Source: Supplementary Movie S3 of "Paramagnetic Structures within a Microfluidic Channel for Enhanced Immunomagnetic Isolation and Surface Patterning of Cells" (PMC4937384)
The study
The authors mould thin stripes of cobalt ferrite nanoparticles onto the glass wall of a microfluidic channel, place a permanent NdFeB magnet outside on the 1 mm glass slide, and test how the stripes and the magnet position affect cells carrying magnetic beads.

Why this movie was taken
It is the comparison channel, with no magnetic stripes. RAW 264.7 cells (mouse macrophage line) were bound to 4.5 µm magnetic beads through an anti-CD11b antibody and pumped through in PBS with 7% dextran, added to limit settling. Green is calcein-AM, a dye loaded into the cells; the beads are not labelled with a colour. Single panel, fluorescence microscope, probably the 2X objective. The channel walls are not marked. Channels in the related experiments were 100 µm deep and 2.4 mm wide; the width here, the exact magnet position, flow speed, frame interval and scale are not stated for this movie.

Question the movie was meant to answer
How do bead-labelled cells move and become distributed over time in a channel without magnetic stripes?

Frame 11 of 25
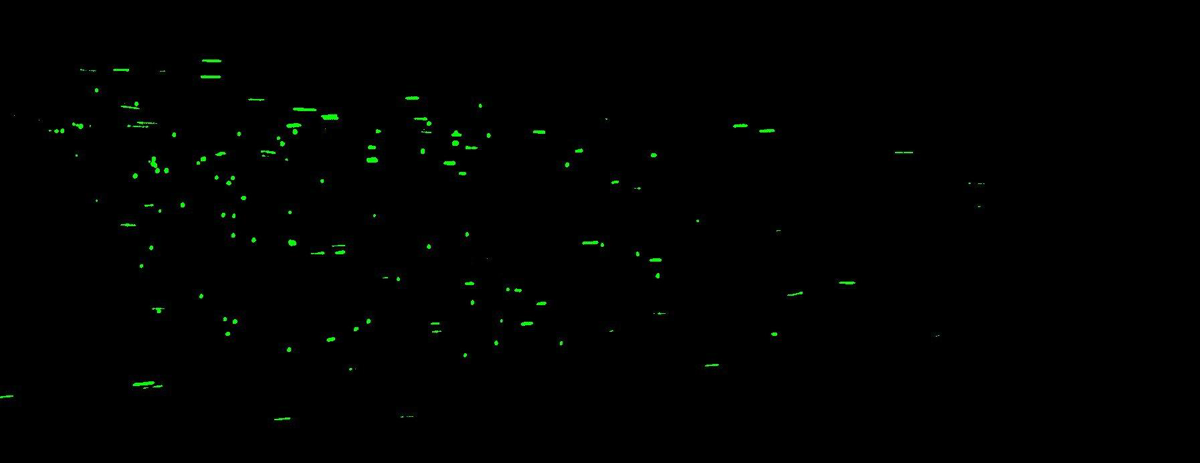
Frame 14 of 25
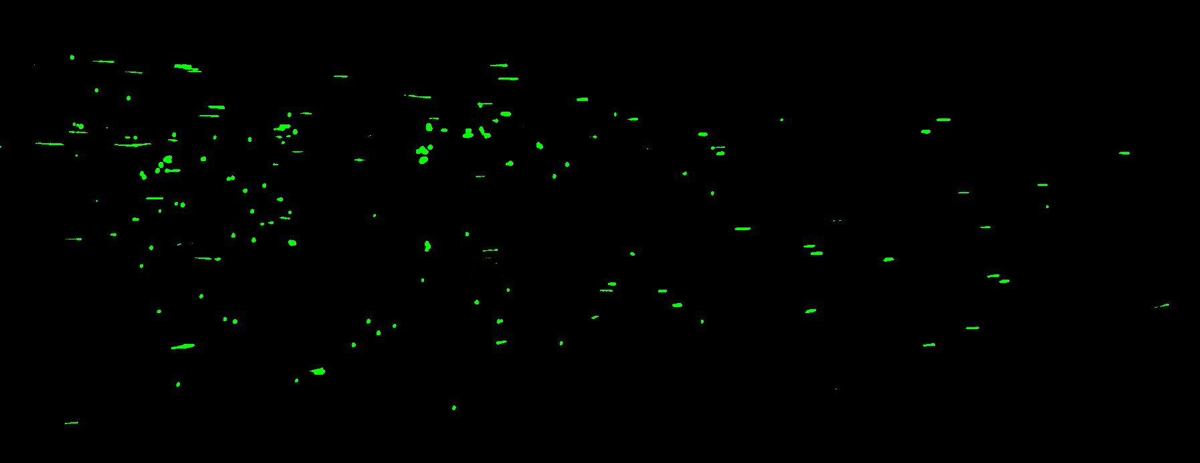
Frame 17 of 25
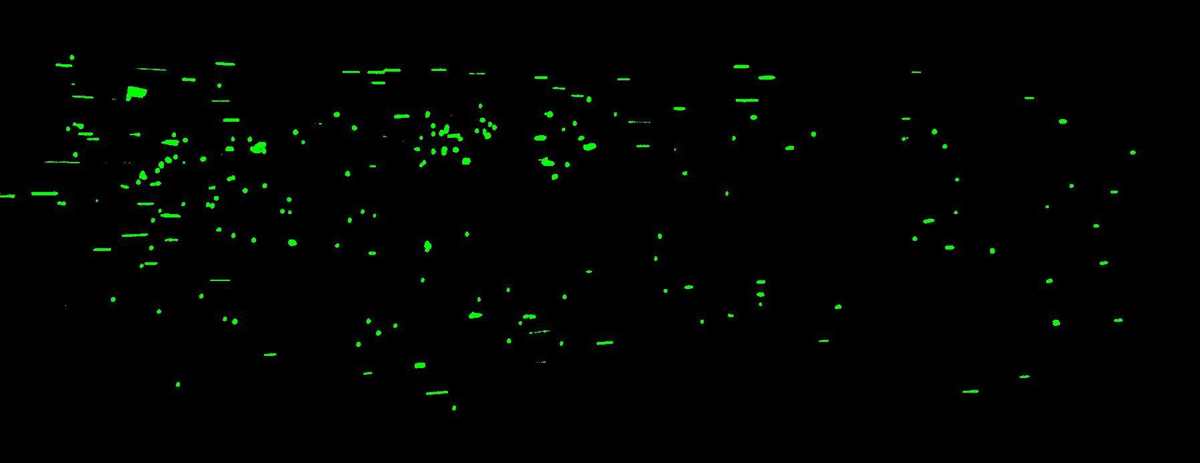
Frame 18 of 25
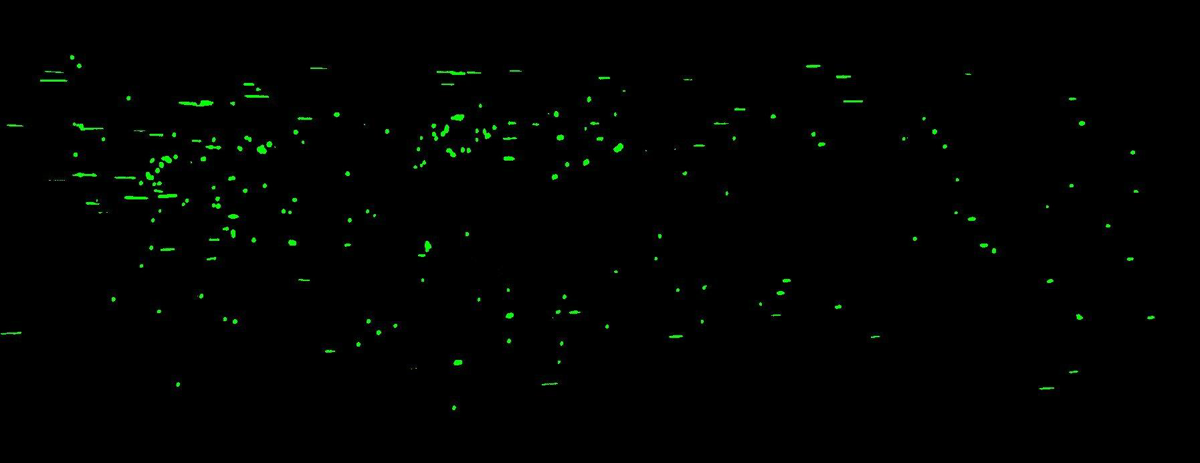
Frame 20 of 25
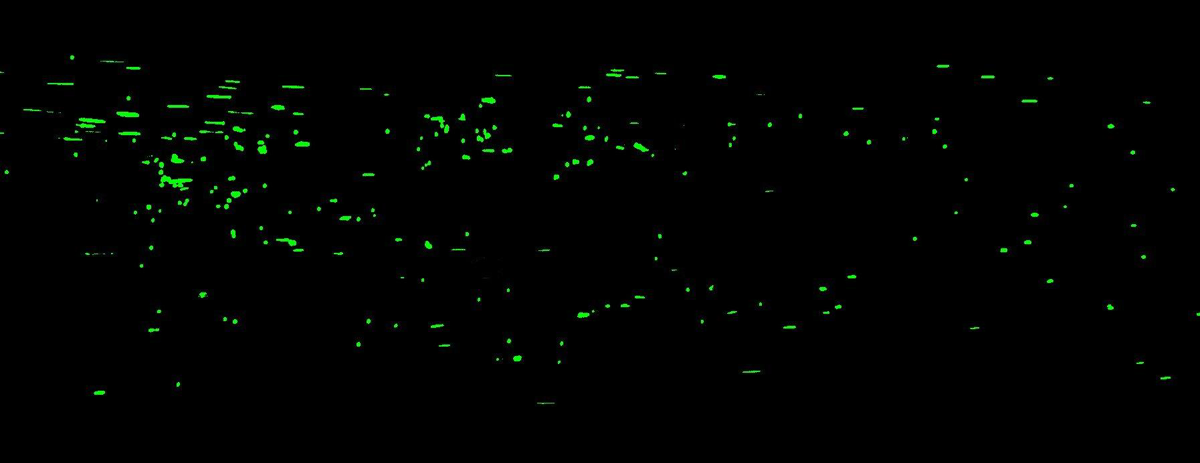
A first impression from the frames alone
A held cell stays put for about eleven frames, is struck by another cell, and both leave as a pair that stops again downstream. Seen: a single compact cell keeps its place from about frame 9 to 19. In frame 20 the spot looks bulkier. In frame 21 the spot is empty and an elongated pair lies a short way downstream on the same line. The pair appears to move on through frames 22 and 23 and to stop near 0.30 of the visible length in frames 24-25. The event between frames 23 and 24 described in the notes looks the same: a streak approaches, a compact cell held for several frames disappears, and a bulkier object continues to about the next held group by frame 25. Neighbours stay fixed both times, so a flow surge is unlikely. Inference: contact can free a long-held cell, perhaps because two joined cells feel more drag, or because a magnetic or adhesive contact tilts the cell off the wall. This is the reverse of a held cell acting as a capture site. It would make retention depend on cell density, with collisions redistributing cells in hops.

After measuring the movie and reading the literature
Struck cell leaves its spot as a pair
In one clear case, a bead-carrying cell that had stayed put beside a magnet for about a minute was joined by a second cell and the two moved off together and stopped again downstream, but this was the only clean pair departure among 14 such contacts counted, so contact is not shown to free held cells in general.

Tests the idea needs but could not get: faster imaging of the strike, visible beads, several cell densities, and a second stripe-free movie. The tests that could be run gave one clear case and no secure general rule.

Bead-labelled macrophages are drawn to the glass by an outside magnet and pushed along by flow, with no stripes to hold them. Frames are 5 s apart at 1 mm/s. Objects that shift about 50 px per frame are far slower than the mean flow, so they are probably rolling or sliding along the glass (inference).

Seen: one cell keeps its place from frame 9 to 19, about 55 s. A cell held about 88 px upstream in frames 17-18 is gone in frame 19, with a faint streak just downstream. In frame 20 the held spot doubles in width and its green signal becomes 8,263, near the sum of the two. In frame 21 the spot is empty and a two-cell object lies 59 px downstream. It ends as a stationary two-lobed pair at x=361 in frames 24-25. Of 35 static neighbours, 33 stayed as it left. This is one case.

The second case is different. The held cell gained a partner and stayed for two frames; the site emptied only when an aggregate several times brighter came through.

Counted: in the sparse half, 12 of 14 first merges left the site occupied, one gave a clean pair departure and one a short displacement. One in 14 is not above the single-cell rate of 9 in 326 (p=0.35). For compact pairs, which leaves out passing streaks, 3 of 17 held-frames ended in a move (p=0.017), but two of these are the reader's own cases; without them it is 1 of 15. The stronger contrast for all merged states, 6/24, includes three objects already streaked by motion. An approaching cell on the same lane made no difference. Sweeping by aggregates looked real by machine (6/8 against 4/17) but fell to 3/6 on inspection. Singles also hop without contact. Striped channels showed no effect (S2: 1/309 against 23/2,643), though they hold cells more strongly.

So case 1 is probably ordinary mechanics: a weakly held cell started rolling after being joined, then stopped. That contact caused it is inferred; drag, tilt and bead attraction are untested. The paper says only that cells stopped at random locations, and none of the figures opened shows the event. The nearest opened work has flow dragging weakly held bead deposits. What remains new is a single documented pair departure, which is of modest interest.

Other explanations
1. Coincident spontaneous release. For: singles leave or shift in 9/326 sparse held-frames, mostly 7-25 px hops with no visible contact. Against: case 1 left in the first interval after joining, following 11 held frames. About 20% for case 1.
2. Merged blobs are often movers in passage, so they 'leave' by definition. For: streaky merged objects 3/7 sparse and 6/28 dense moved (crops). About 50% as the main source of the 6/24 against 9/326 contrast; it does not explain case 1.
3. Substitution: the held cell left unseen and the pair is two other cells. For: 5 s gaps. Against: signals of both earlier cells add up. About 7%.
4. Surge, drift or codec artefact. Against: 33/35 neighbours fixed. Below 3%.
5. Sweeping by large rolling aggregates, as a separate process from single-cell strikes. For: (589,99), (480,105), (152,220). Against: (151,247), (72,57), (476,130) remained; 3/6 against 4/17 on neighbouring lanes, p=0.32. About 35%, undecided.

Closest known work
Nearest opened: PMC8233783 (passages). Magnetic bead deposits on a microchannel wall near a magnet are dragged downstream by flow when the magnetic force is weak. Same: weakly held magnetic objects moved on by drag. Differs: bulk bead deposits, no strike. What is left as new: a single held cell leaving as a pair, one case.
PMC3281875 (passages): flowing tumour cells collide with adherent neutrophils, form transient aggregates, adhere or detach. Same: flowing cell meets held cell. Differs: molecular adhesion; in the passages read the held cell is not reported carried off.
PMC8497522 (passages): bead motion against flow; no collision release in the passages found.
PMC5690466 (not opened, abstract): drag of bead chains depends on length. PMC7400106 (not opened, abstract): incoming bacteria may interact with adhered ones.
Ten searches found no report of collision release of magnetically held cells, but they match titles and abstracts only.

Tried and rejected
- Approaching mover on the same lane: no effect in the sparse half, 2/65 against 2/77 neighbouring lane and 13/257 none.
- First whole-movie contact test, 30/262 against 18/473 (p=0.0001): dropped because of duplicate sites, passing streaks and dense-zone blobs. Its sparse-half comparison with neighbouring lanes gave p=0.20.
- All merged states, dense half: 8/33 against 15/195 (p=0.008); compact pairs only 2/5 (p=0.06). Not used: crowded blobs cannot be separated.
- Sweep by movers of two or more cells: automated 6/8 against 4/17 (p=0.028). On the crops (72,57) was still held in frame 24 and two were ambiguous, leaving 3/6 against 4/17 (p=0.32). Control events were not hand-checked.
- Single movers over a held cell: 3/14 against 3/25, p=0.65.
- Mass gain by sweeping aggregates: not measurable (0.40-1.37x variation).
Held-frames of one site are not independent, so all p values are optimistic.

